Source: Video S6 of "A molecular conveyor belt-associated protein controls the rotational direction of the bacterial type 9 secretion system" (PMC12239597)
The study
The authors ask how GldJ, a protein of the cell-surface conveyor belt, and GldK, a ring protein of the rotary secretion system, affect motor rotation and cell movement. They use mutants, tethered-cell assays, cell tracking and simulations.

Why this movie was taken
Strains from a genetic screen begun with GldJ ΔC8 (last eight amino acids of GldJ deleted) carried a GldK point mutation plus changes in a putative LuxR-like protein (N178K) and an ACP synthase. Rebuilt strains separate these changes. Here GldJ ΔC8 cells carry LuxR N178K with GldK R73S, M77L or N307S. The caption lists three strains; the first frame is labelled R73S and the last N307S, so they appear to be shown one after another. Cells are on glass in a tunnel slide, unstained, in phase contrast (dark rods). Recording was at 15 frames per second; printed clock in seconds (0 s first frame, 26 s last; it may restart for each strain). Scale bar 5 µm.

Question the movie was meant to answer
How do individual cells of each strain behave on glass, and does the LuxR change matter?

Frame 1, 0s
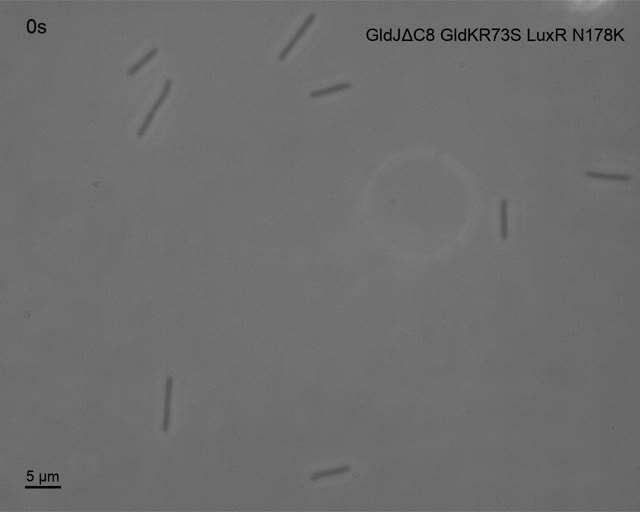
These are single *Flavobacterium johnsoniae* cells, which have no flagella and normally glide over glass at a micrometre or two per second (1.7 µm/s on average in PMC8986121). From other work, the proton-motive force drives GldL–GldM motors in the inner membrane. Through the periplasm, their rotation is thought to reach the GldK/GldN ring and a belt or rail that contains GldJ, probably just beneath the outer membrane (PMC9870892). SprB adhesins travel along this helical path, and when SprB grips the glass, the cell moves.

Here GldJ lacks its last eight residues. Whole GldJ is needed to keep GldK stable, but earlier work found that losing only these residues leaves secretion working while cells barely move (PMC9127263). The basic fault is therefore more likely in drive or coupling than in SprB delivery, although a changed GldK, part of the secretion machine, could alter either. The test is how these cells behave when GldK carries R73S, the first of three substitutions, alongside LuxR N178K. Isolating the LuxR effect needs comparison with strains lacking that change.

At 0 s, eight separate, intact rods about 4–9 µm long lie nearly flat and in focus, so they are probably at or near the glass. Their axes point in varied directions, with no sign of a shared flow alignment. One frame cannot show whether they are gliding, pivoting, drifting or stuck; displacement along the long axis, reversals and flips will tell.

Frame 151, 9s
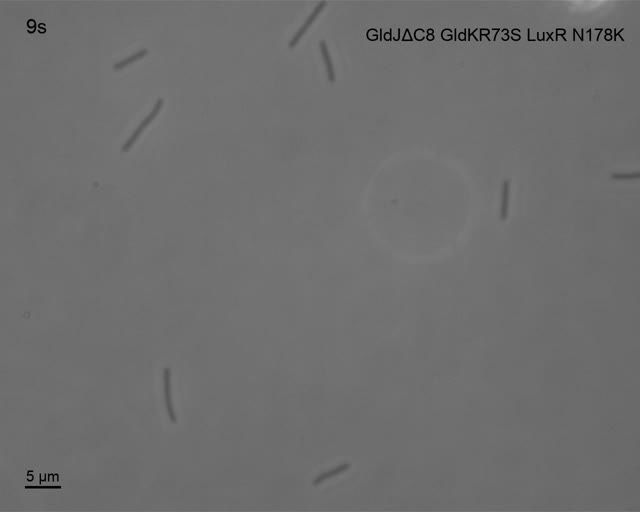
The R73S cells are mobile on the glass, but most keep undoing their own progress. The short cell at upper left shuttles along its long axis in steps of about 1–3 µm, reversing repeatedly until about 7 s; it then keeps one heading, covering over 3 µm lengthwise by the end of the interval at roughly 1.2 µm/s, although this leaves it less than 2 µm from its start. The cell at the right edge also shifts in and out of view, while the lowest rod backs up, returns and then mainly pivots. Another rod holds its angle until almost 6 s, then swings by about 65° in less than a second around one pole, which shifts only about a micrometre, and afterwards moves along its new axis.

The cells step at different times and in different directions, so flow or stage drift is unlikely to explain most of this.

The sustained lengthwise run and the abrupt swing suggest SprB still reaches the surface and some motor drive reaches it. Reversals probably mean adhesins grip in competing directions or let go easily; Brownian motion of loosely held cells could explain the smaller wobbles. LuxR's contribution remains untested here.

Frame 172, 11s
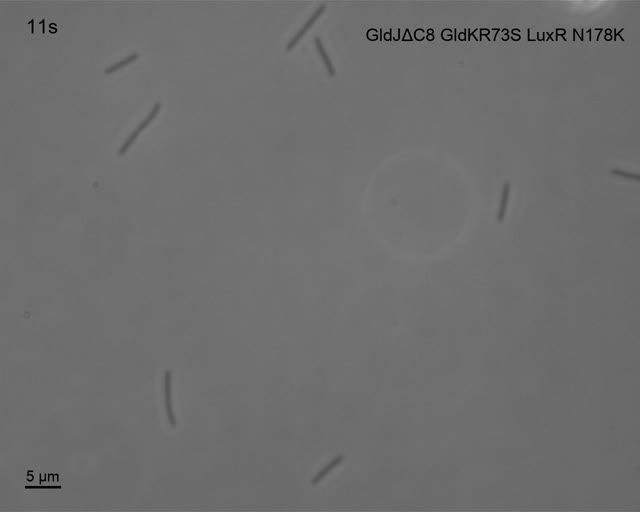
Most R73S cells are held near the glass and restless without getting far, but one keeps gliding. The short upper-left cell advances a further 1.3 µm along its axis in about 1.4 s, smoothly and in the heading it took up after 7 s. At nearly 1 µm/s, this is a run driven by the belt rather than a jitter, though slower than the wild-type average of 1.7 µm/s, which would carry a cell about 2.4 µm in this time (PMC8986121).

The lowest rod, about 5.5 µm long, swings by roughly 30° in under half a second, pauses and then turns partway back, while its lower pole stays within about 1.5 µm. That fits a grip near this pole, perhaps one or a few SprB filaments, with the rest of the body free. The swing seems fast for thermal motion alone in a rod this long, so the motor or belt probably contributed, although one jump that partly reverses does not prove it.

The other cells tilt by less than 20° or creep about 0.2–0.8 µm, which Brownian motion on loose attachments could explain. Drive therefore reaches at least one cell here, while in the others it is weak, brief or hidden.

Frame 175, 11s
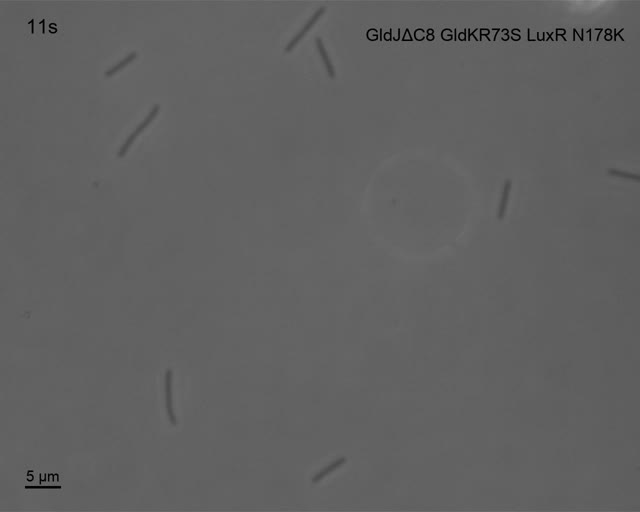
Almost nothing happens to the R73S cells here because only a fifth of a second passes. Their shifts are about 0.1–0.4 µm: the short rod at right slips slightly along its axis, while the upper-left and lowest rods tilt by about 6–7° in opposite directions. Every cell keeps roughly its place and orientation, and none detaches.

Steps this small are what loosely held rods would show from thermal motion alone, so they give no new evidence of motor drive. They give no evidence of a defect either: a wild-type cell gliding at the 1.7 µm/s reported in other work (PMC8986121) would also move only about 0.3 µm in this time. The upper-left cell's run is not interrupted in any way that so short an interval could establish. Too few adhesins, a weak grip or poor coupling of the motor to the belt could each explain why its neighbours make less headway, and these frames cannot separate them.

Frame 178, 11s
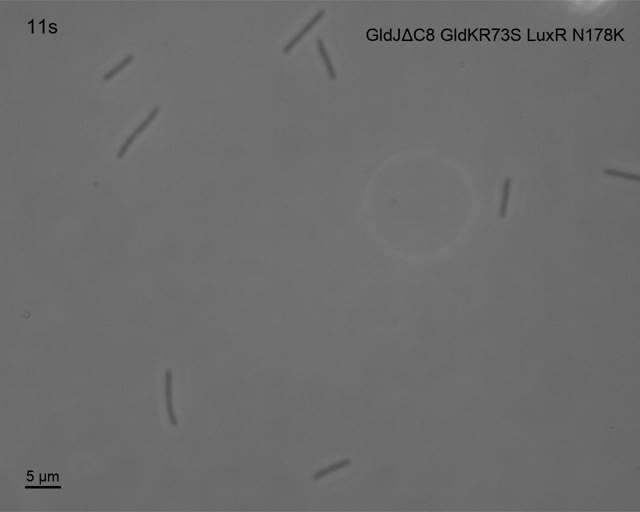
The R73S cells stay attached, and within another fifth of a second they shift by no more than about half a micrometre at their centres. The upper-left cell moves farthest, about 0.5 µm along its axis in the heading it has kept since about 7 s, so its run is continuing. The lowest rod tilts by about 10°, its lower-left pole moving nearly half a micrometre while the opposite pole swings almost twice as far. This weakly supports the earlier idea of a grip near that pole. The cell at the right edge brings its visible pole roughly 0.7 µm farther into view, and the longer rods barely move.

The cells' unequal shifts argue against drift. For the edge cell, one small axial step could be a brief pull by SprB on the belt, or thermal slipping of a loosely held cell; only continued movement the same way would favour drive. The interval therefore confirms retention on the glass and extends one run, but it adds nothing separable about LuxR.

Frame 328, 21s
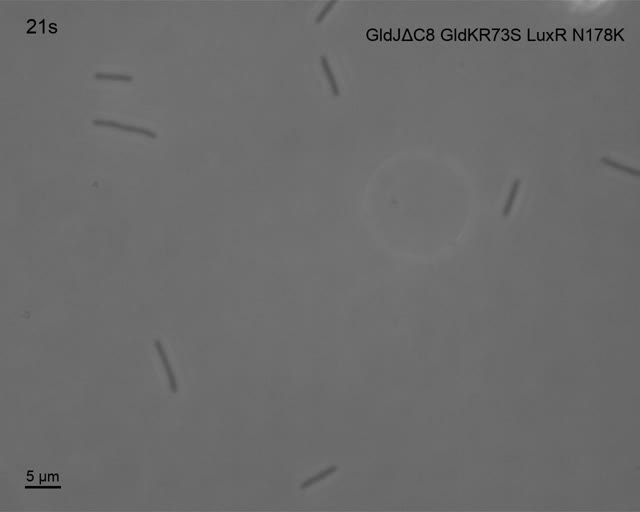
Several R73S cells now glide, though haltingly, so the belt is evidently driving much of this population. The short upper-left cell carries its run on to about 15 s, making some 8 µm along its axis since 7 s at about 1 µm/s; it then backs up nearly 3 µm, advances again and reverses once more. The long cell at the top edge first slips back about 1.5 µm, then moves lengthwise out of view from about 13 to 20 s, covering roughly 6 µm at nearly 1 µm/s with a pause near 15 s. The lower-left rod advances 4–5 µm along its axis in two bouts separated by a pause.

Elsewhere drive is poorly sustained or opposed: the long upper-left rod swings about 50–60° by 14 s, slides nearly 3 µm and then returns, the right-edge cell turns by about 70° and most of the way back, and the rods below the top-edge cell and inside the right edge shuttle. The cells' steps do not coincide in time, so a common flow cannot explain them. Intermittent SprB grip or faltering belt drive could.

The lowest rod pivots widely while its lower-left pole wanders 2–3 µm, so my earlier suggestion of a grip near that pole looks wrong, or at best temporary. LuxR's contribution remains unresolved.

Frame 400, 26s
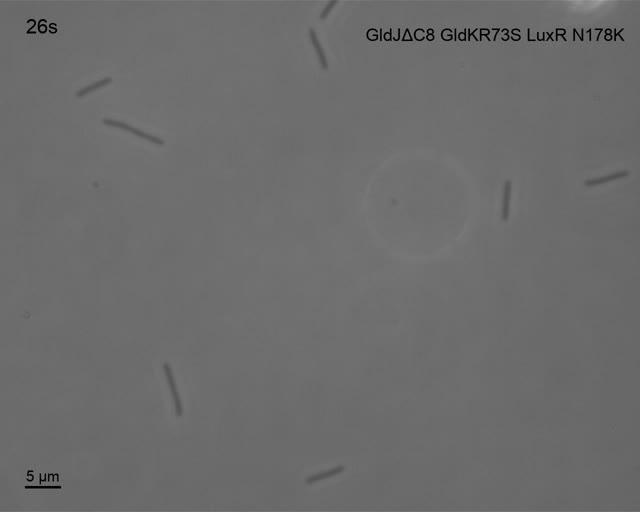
The R73S cells are still gliding in short, uneven bouts, often reversing. The rod just below the top-edge cell shifts little until about 23 s, then travels some 4 µm along its axis by 26 s, about 1.2 µm/s. The belt can therefore deliver near-normal speed, so what fails is probably continuity rather than drive altogether.

The lower-left rod turns back: it retraces about 3 µm of its previous advance, pausing on the way. The rod inside the right edge also slides about 3 µm along its axis and then returns some 2 µm, while the short upper-left cell moves on by about 3 µm in two steps. The right-edge cell moves inward by about 3 µm, backs up and returns while turning nearly 40°, as if a few SprB grips catch, let go or pull against each other. From other work, SprB can be carried in either direction along the cell on a closed helical loop, so a change in which adhesins hold the glass could reverse a cell without any change in the motor; that is a guess here. Brownian wobble would suffice for the remaining small tilts, such as those of the lowest rod.

All cells stay near the glass, so weak or intermittent grip fits as well as faltering motor coupling. LuxR's role still needs the matched strains.

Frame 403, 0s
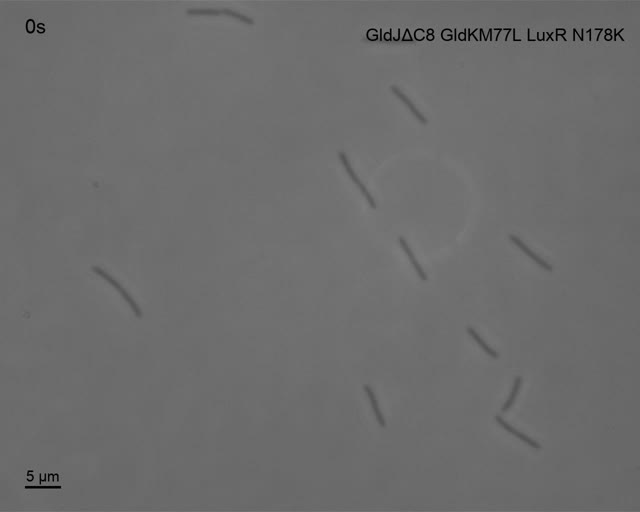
The movie now cuts to a different strain, so nothing here continues the R73S cells' behaviour. GldJ ΔC8 and LuxR N178K stay the same, but GldK now carries M77L. This swaps one uncharged hydrophobic side chain for another only four residues from R73, where the earlier change removed a positive charge. If both residues serve the same part of GldK, the two strains may glide alike, but that is a guess until these cells move.

About eleven intact rods, 5–10 µm long, lie flat and in focus, so they are probably at or near the glass. The longest, at the top, bends near its middle, perhaps a cell close to division. Most of the others share a similar diagonal axis, unlike the R73S cells. Residual flow during settling could align them, as could chance, so movement in one common direction would need checking against drift. Independent runs, opposed directions and reversals would indicate belt drive through SprB.

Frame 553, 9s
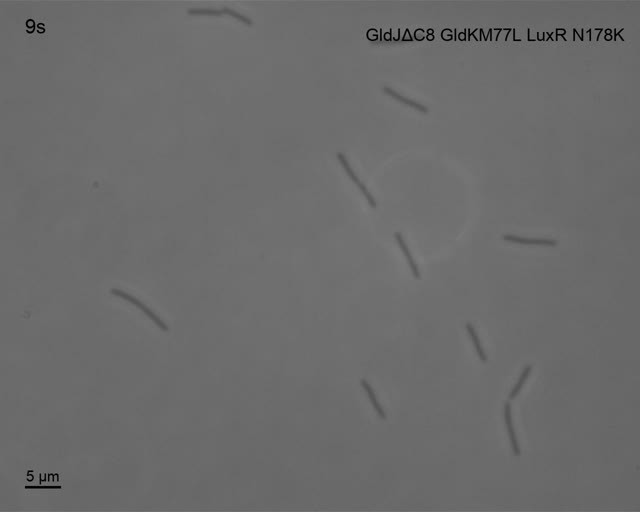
The M77L cells hold onto the glass but mostly turn on the spot, with only one clear run. The curved, isolated cell at far left advances about 1 µm, slips slightly back, waits until about 6 s, then glides some 2.5 µm by 8 s, roughly 1.4 µm/s. The belt can thus move this cell at near-normal speed, but briefly, much like the halting R73S runs.

The right-hand rod swings about 45–50° by 3–4 s around its middle, then largely holds its new angle before turning partly back. The lowest rod turns some 40° stepwise in one direction, its upper pole near a neighbour; the gap between them opens and closes, so a fixed link is unlikely. SprB pulling on one patch could turn cells this way, though thermal pivoting on a loose grip remains possible.

The cells step independently of one another, arguing against the flow I considered earlier. The bent cell and the long rod nearest it hold still to within a tenth of a micrometre or so; they may be gripped firmly or undriven.

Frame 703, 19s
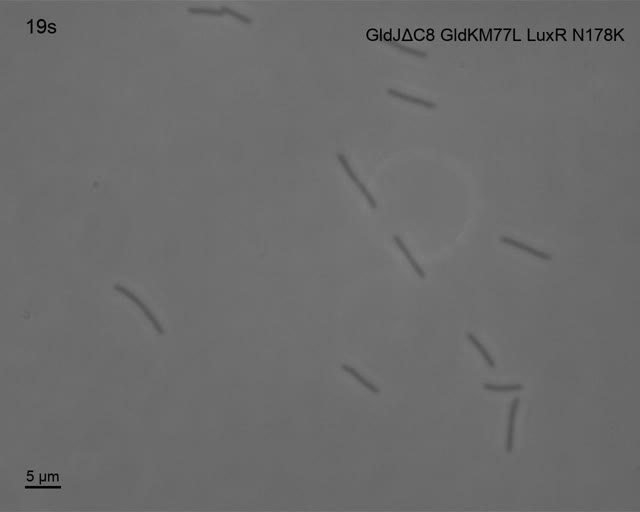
The M77L cells stay on the glass but still turn more than they travel, and none makes a sustained fast run. The short rod beside the lowest cell turns about 60° in one direction by 14–16 s, then hovers at its new angle, its middle having shifted roughly 2 µm. The lowest cell slides up so that its pole rests against the short rod's side from about 13.5 to 16 s, and over half of the turn happens then, so pushing by the neighbour may contribute; they part afterwards, so the two are not firmly joined. The isolated rod to their left creeps about 2–3 µm while its angle wavers, then swings about 20° at 19 s. The rod just below the long motionless one moves most clearly along its axis: it creeps nearly 3 µm between 13 and 18 s, then slides back over 2 µm in less than two seconds.

SprB adhesins pulling from one side and letting go could produce these turns and reversals, but thermal motion on a loose grip could account for the slower ones. The curved cell that ran earlier now only jitters, so its drive or grip did not last. The bent cell and the long rod stay put, which argues against flow. LuxR remains untested.

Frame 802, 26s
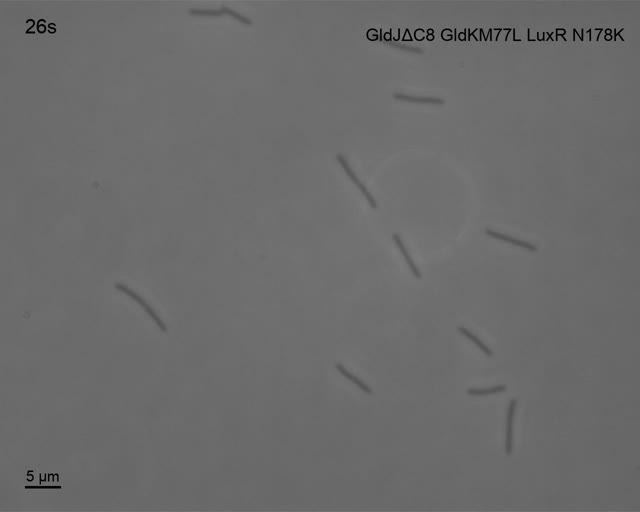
The M77L cells finish as they began, holding onto the glass and creeping rather than running. The right-hand rod works its way about 2–2.5 µm roughly along its axis over 7 s, its angle wavering by 10–15°. The short rod beside the lowest cell moves about 2 µm lengthwise, more than half of it by 23 s, then edges on. Both average about 0.3 µm/s, well below the curved cell's earlier run.

SprB gripping briefly on a faltering belt would produce such slow, interrupted progress. These two, the isolated rod and the rod above the short one end up displaced in roughly the same direction, which might suggest weak flow. However, their steps do not coincide in time, the rod just below the label moves about 1 µm the opposite way, flattening its angle by roughly 10° after 24 s, and the bent cell and long rod stay put. A shared flow is therefore unlikely to be the main cause, though slow thermal slipping on a loose grip remains possible.

M77L seems to move less than R73S here, but a few cells cannot establish a difference, and LuxR remains untested.

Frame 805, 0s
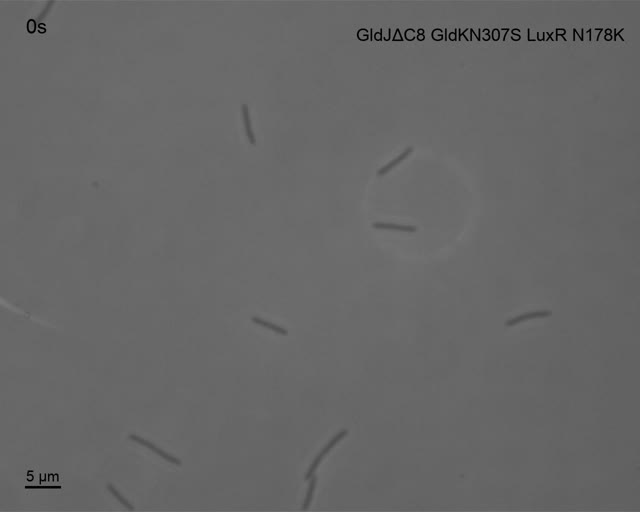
The movie cuts to the third strain, so these are new cells and nothing here continues the M77L behaviour. GldJ ΔC8 and LuxR N178K are unchanged, but GldK now carries N307S, which replaces an amide side chain with a smaller, still polar hydroxyl. Residue 307 lies more than 200 positions from R73 and M77, so similar gliding would suggest that separate parts of GldK's sequence can influence the same step; folding could still bring them together.

About ten rods, the complete ones 5–9 µm long, lie flat and in focus, probably at or near the glass. Their varied axes give no sign of flow alignment. Two at the lower edge meet pole to pole, either recently divided sisters or a chance contact; separation would show only that they are not firmly joined. One frame cannot tell driven cells from loosely held ones, so runs along the long axis and reversals are what to look for.

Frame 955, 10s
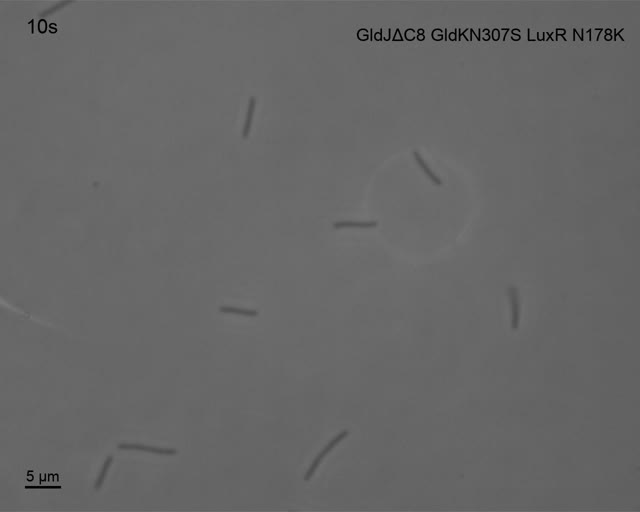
The N307S cells use their grip on the glass more actively than the M77L cells did, and some move so strongly that they lift off at one end. The rod in the middle glides lengthwise about 5.5 µm by 6 s, starting near 1.3 µm/s, then stalls. The right-hand rod covers over 5 µm along its axis between 1 and 4 s, near 1.9 µm/s, slips partway back, swings about 50–60° by 8 s and glides some 4 µm along its new axis. At about 9.8 s its leading end rises out of focus while its trailing pole stays down, and it lands pointing back the way it came.

The rod above the middle one did much the same in the first second: it swung about 120° around a fixed pole, its free end briefly out of focus, and afterwards turned slowly the other way by about 35°. These look like flips about a pole held by SprB, the body swinging freely once its other grips are lost; which adhesins hold is a guess. The long lower-left rod backs up nearly 5 µm between 4 and 8 s, and the uppermost complete rod moves about 2.5 µm in under two seconds and later returns.

Runs in different directions, with one long bent rod motionless, fit belt drive through SprB better than flow. The pole-to-pole pair parts by 3 s as the shorter cell leaves view; they could still be sisters. LuxR remains untested.

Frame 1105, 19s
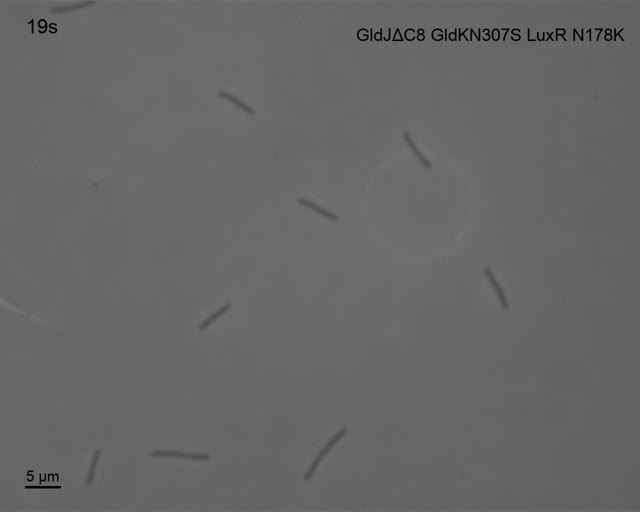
The N307S cells keep gliding in bouts, and three of them now flip end over end. The uppermost complete rod glides about 4.5 µm lengthwise from 13 to 16 s, then rears up until it is seen end-on, standing on its trailing pole, and within about half a second falls back onto the glass on the other side; it then slides about 3 µm along its new axis. The rod above the middle one runs over 4 µm between 14 and 17 s, then at about 18 s swings roughly 150° around its trailing pole, its free end out of focus. The rod to the left of and below the middle one also stands up and lands reoriented just before 18 s.

In each case the rear pole stays put while the rest swings over it, so a firm grip there, probably by SprB, seems to hold while the front lets go. Thermal motion could tip a body once it is free, but the runs leading into the flips point to drive.

The belt can also restart after a stall: the middle rod travels about 5.5 µm along its axis by 16 s, averaging nearly 1 µm/s with uneven steps, before stopping and tilting by about 25°. The long lower-left rod covers some 4 µm in the opposite direction by 13 s, then mostly pauses. The right-hand rod turns about 80–90° by 16 s, then swings much of the way back. The bent rod is still motionless, which argues against flow. N307S looks the most active strain here, although the sample is small and LuxR remains untested.

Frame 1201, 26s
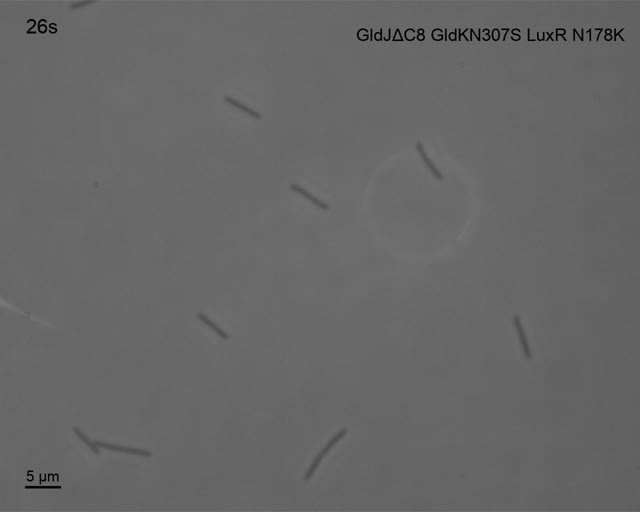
The N307S cells now make their strongest runs, so the belt can carry some of them at wild-type-like speed for several seconds. The long lower-left rod stalls until about 22 s, then accelerates lengthwise and covers some 7 µm by 26 s, near 2 µm/s at its fastest. The right-hand rod keeps going throughout, about 8 µm at just over 1 µm/s, so not every N307S run breaks up quickly. The short lower-left rod slips back, then advances about 5 µm between 23 and 25 s, about 2.5 µm/s.

The short rod next turns roughly 45° around its rear pole while the long rod approaches. Most of this turn is complete before the two poles meet, just short of 26 s, so contact cannot have started it; an adhesin holding the rear pole while the front lets go fits better. Afterwards the poles stay in touch.

These different headings, with the bent rod still motionless, favour SprB-driven gliding over flow. The rod above that pair turns about 100° nearly in place, with a pause, so grip or drive remains uneven between cells. All three strains carry LuxR N178K, so its contribution cannot be judged from this movie alone.

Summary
*Flavobacterium johnsoniae* glides without flagella. From other work, rotary motors drive a surface belt containing GldJ, which carries the adhesin SprB; when SprB grips the glass, the cell moves. Here GldJ lacks its last eight residues, a change known to leave secretion working but movement very poor (PMC9127263). Three strains with different GldK substitutions are shown in turn, each for 26 s.

R73S cells mostly shuttled, tilted and pivoted, but some glided in bouts: the short upper-left cell ran about 8 µm between 7 and 15 s, another left view at 13–20 s, both near 1 µm/s, and a third ran about 4 µm at 23–26 s. M77L cells mostly turned in place or crept near 0.3 µm/s, with one run of about 2.5 µm at 6–8 s. N307S cells were the most active: runs reached about 2 µm/s, the middle rod stalled and restarted, and four cells swung over or up-ended on one pole.

Opposed headings, unsynchronised steps and motionless neighbours favour belt drive over flow, although Brownian motion could explain small shifts, especially in M77L.

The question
The movie shows that all three strains stay near the glass and that at least some cells of each can glide, usually in interrupted bouts. The best evidence is R73S at 7–26 s, M77L at 6–8 s and 13–20 s, and N307S throughout. N307S looks most active and M77L least, but with eight to eleven cells in one field per strain, that ranking is tentative.

On its own it cannot say whether the LuxR change matters, because every strain carries N178K. Companion movies from the same paper help. GldJ ΔC8 cells with LuxR N178K alone barely move: the median displacement over 1 s is about 0.1 µm and none of eight cells makes a run, so N178K by itself does not restore gliding. The same GldK substitutions without it move about as much as here (medians of about 0.7, 0.5 and 0.9 µm for R73S, M77L and N307S, against 0.6, 0.4 and 0.8 µm with it). GldK therefore seems to account for most of the gliding, and LuxR N178K for little. A small LuxR effect is not excluded, since each field gave only four to eleven tracks; many more cells, filmed identically, would be needed.

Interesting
N307S cells flip. Several swing over one pole within about a second, with the body out of focus or seen end-on, as at 9.8, 16 and 18 s; most had just been running, and the trailing pole stayed put. Such up-ending was not seen in R73S or M77L here. This suggests, with moderate confidence, that the front of the cell loses its hold while a few adhesins keep the rear pole down. Labelled SprB would show whether adhesins gather at that pole.

Neighbouring cells differ sharply. The bent N307S cell holds the same place and angle at 0 and 26 s while others run. It may be undriven or simply stuck. The difference is clear, its cause unknown. Labelling SprB would show whether adhesins still move on immobile cells.

Cells stall and restart near normal speed, as the N307S middle rod did, and many retrace their paths: the N307S right-hand rod ran over 5 µm early and 8 µm late, yet ended only 2–3 µm from its start. This suggests, with moderate confidence, that continuity of grip or coupling fails more than peak drive. Filming labelled SprB during stalls would help: moving SprB implies lost grip, while stopped SprB implies a blocked belt or failed drive. Collapsing the proton-motive force, which stops wild-type gliding (PMC8986121), would separate driven turns from thermal ones.

